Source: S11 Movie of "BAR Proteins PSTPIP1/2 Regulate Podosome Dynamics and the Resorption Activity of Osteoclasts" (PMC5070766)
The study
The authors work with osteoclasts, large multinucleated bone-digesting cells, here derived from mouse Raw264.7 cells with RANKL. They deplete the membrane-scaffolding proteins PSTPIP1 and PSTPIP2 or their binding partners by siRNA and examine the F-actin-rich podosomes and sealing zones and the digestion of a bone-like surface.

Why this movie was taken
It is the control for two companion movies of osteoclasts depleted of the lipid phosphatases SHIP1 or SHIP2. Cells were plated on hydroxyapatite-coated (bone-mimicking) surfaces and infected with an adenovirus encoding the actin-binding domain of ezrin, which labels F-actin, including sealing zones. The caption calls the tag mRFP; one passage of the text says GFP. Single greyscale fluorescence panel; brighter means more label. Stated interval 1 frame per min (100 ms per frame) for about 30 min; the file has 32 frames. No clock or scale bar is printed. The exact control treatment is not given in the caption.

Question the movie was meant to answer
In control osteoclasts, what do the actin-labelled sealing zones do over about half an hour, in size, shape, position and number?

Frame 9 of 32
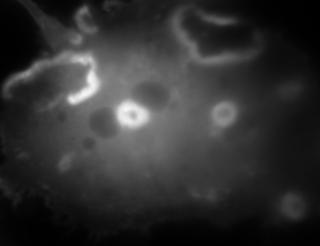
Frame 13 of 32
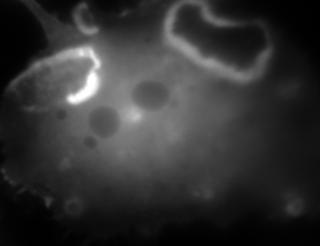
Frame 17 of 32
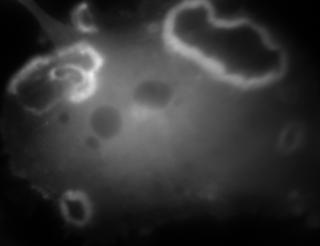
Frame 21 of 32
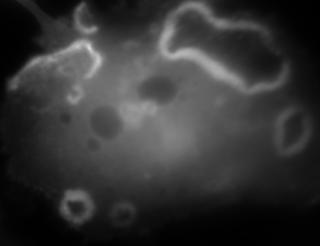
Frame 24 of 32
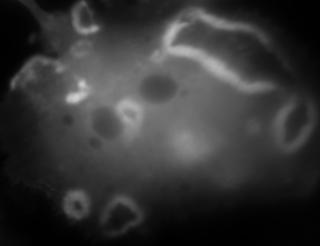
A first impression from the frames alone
Belts move in discrete steps: a second actin strand forms beside the old rim, a slit or pocket opens between them, then one wall is lost. Seen: the doubled-wall motif recurs at several places. A new band appears outside a stub that then disappears, a doubled rim shows at the outer end, and a small hole opens within the band at the cell-body corner and then joins the lumen. Later the tip splits into two strands and the outer one is lost, so the same motif accompanies retreat. Known: podosome belts can shift by assembling on one side and disassembling on the other. Inference: the movement may be saltatory, with a local strand or mini-ring built beside the rim and then merged, rather than a smooth treadmill. This could let the rim relocate while one wall keeps the seal. The notes describe the individual events but do not join them into one mechanism.

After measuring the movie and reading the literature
Bone-cell actin rings sometimes hop sideways locally
In one bone-digesting cell, at three places on one actin ring, a second wall was seen about 5 micrometres outside the old one and the old wall was gone within a minute or two, while another side of the same ring slid smoothly.

The test that would settle the mechanism, imaging every few seconds with adhesion and membrane markers, cannot be run on this movie, and the tests of general stepping that could be run came out against it. What remains is a local event in one cell.

Osteoclasts seal off bone with rings of actin-rich adhesions. The first reader proposed that these rings move in discrete steps: a second strand forms beside the old rim, a slit opens, and one wall is lost. Five sites were listed; three of five, all on one belt, do this outward. At the outer corner a second wall appears 12.8 px outside the creeping old rim in frame 11, and at the outer end two walls 12.8 px apart coexist in frame 15. At the cell-body corner the wall is parked in frames 15-19, a second wall lies 10.7 px outside in frame 19, and only the outer one remains in frame 20. Both walls lie in single, unrepeated frames. By my scale estimate the hops are about 5 micrometres. The remaining two differ: the tip splits during retreat and the horseshoe arc fades inside the lumen.

Measurements against a general mechanism are clear. The lower wall of the same belt slides as one peak at about 1.4 um/min, within published rates. No second mode appears in displacements, and neither doublet frequency nor large displacements separate controls from knockdowns. The scan flagged the outer corner only weakly, and a first line at the cell-body corner gave a weak inner peak. Rim width limits what can be resolved, so no step size follows. Visible gaps in the belt weaken the seal-keeping idea.

Elsewhere, merging patches, lobes or mini-rings are visible by eye in three of three other controls, but the measured two-wall sequence was verified in none of the five other movies. Knockdowns looked mostly static.

The source paper shows this experiment in Fig 4, as snapshots and diameters, and states that zones move by outer assembly and inner disassembly. The nearest known work describes treadmilling plus ring fusion. The best reading is therefore familiar: treadmilling with occasional small-scale fusion just outside the rim. What may be new is a parked wall replaced by one outside it, seen once. Independent nucleation is inferred, and thinning of a wide band remains a live alternative.

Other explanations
1. General stepping of all belts. For: three hops, one after five parked frames. Against: smooth lower wall and no secondary displacement mode. Probability 0.05.
2. Undersampled smooth movement of one wide band whose middle thins. For: 1-min interval; A and B old walls advancing; hole within the band at C; weak inner peak on the first C line. Against: old wall stays in place while the second is 11-13 px away; C did not move for five frames. Probability 0.18.
3. Focus artefact, membrane folds or walls at different heights. For: widefield, no z-series or membrane marker. Against: old wall is lost lastingly and lumen extends into the slit. Probability 0.07; not excluded at tip D.
4. Drift, splice or saturation: excluded as the cause of A-C, since both walls are in single frames and the belt is not visibly clipped.

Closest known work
Nearest: PMC3230604 (passages opened). Same: rings expand outward at typically 1-3 um/min by a treadmill-like process (new podosomes outside, loss inside) and grow by ring fusion; my smooth wall is ~1.4 um/min. Differs: glass micropatterns; no resolved second strand beside the same rim in passages read. Left as possibly new: only the parked-wall hop seen once (site C), and the 1-2 frame coexistence of two walls at 3 sites.
PMC1779809 (passages opened): GFP-actin osteoclasts on bone, 1-min temporal-ratio images of rapid remodelling; no doublet motif in passages read, movie not viewed.
PMC5979552 (passages opened): review; actin fusion and fission like actin waves, patches precede sealing zones; no hop event in passages read.
PMC9255968 (passages opened): synchronised podosome islets in the zone; nanoscale structure, not relocation.
PMC5482982 (search hit only, not opened): osteoclasts can move while resorbing.

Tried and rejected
Doublet fraction as a test: rejected, it counts small rings, opposite walls and texture and is as high in static knockdowns. Second displacement mode: looked for, none found; large displacements in knockdown S2 (1.3%) exceed control S6 (1.0%). First kymograph lines partly oblique; replaced. Lines through events were hand-placed after seeing them. Seal-keeping: weakened by open gaps. One mechanism for all five sites: rejected, D retreats and H is inside the lumen. S1 and S6 line tests failed to capture a doublet.

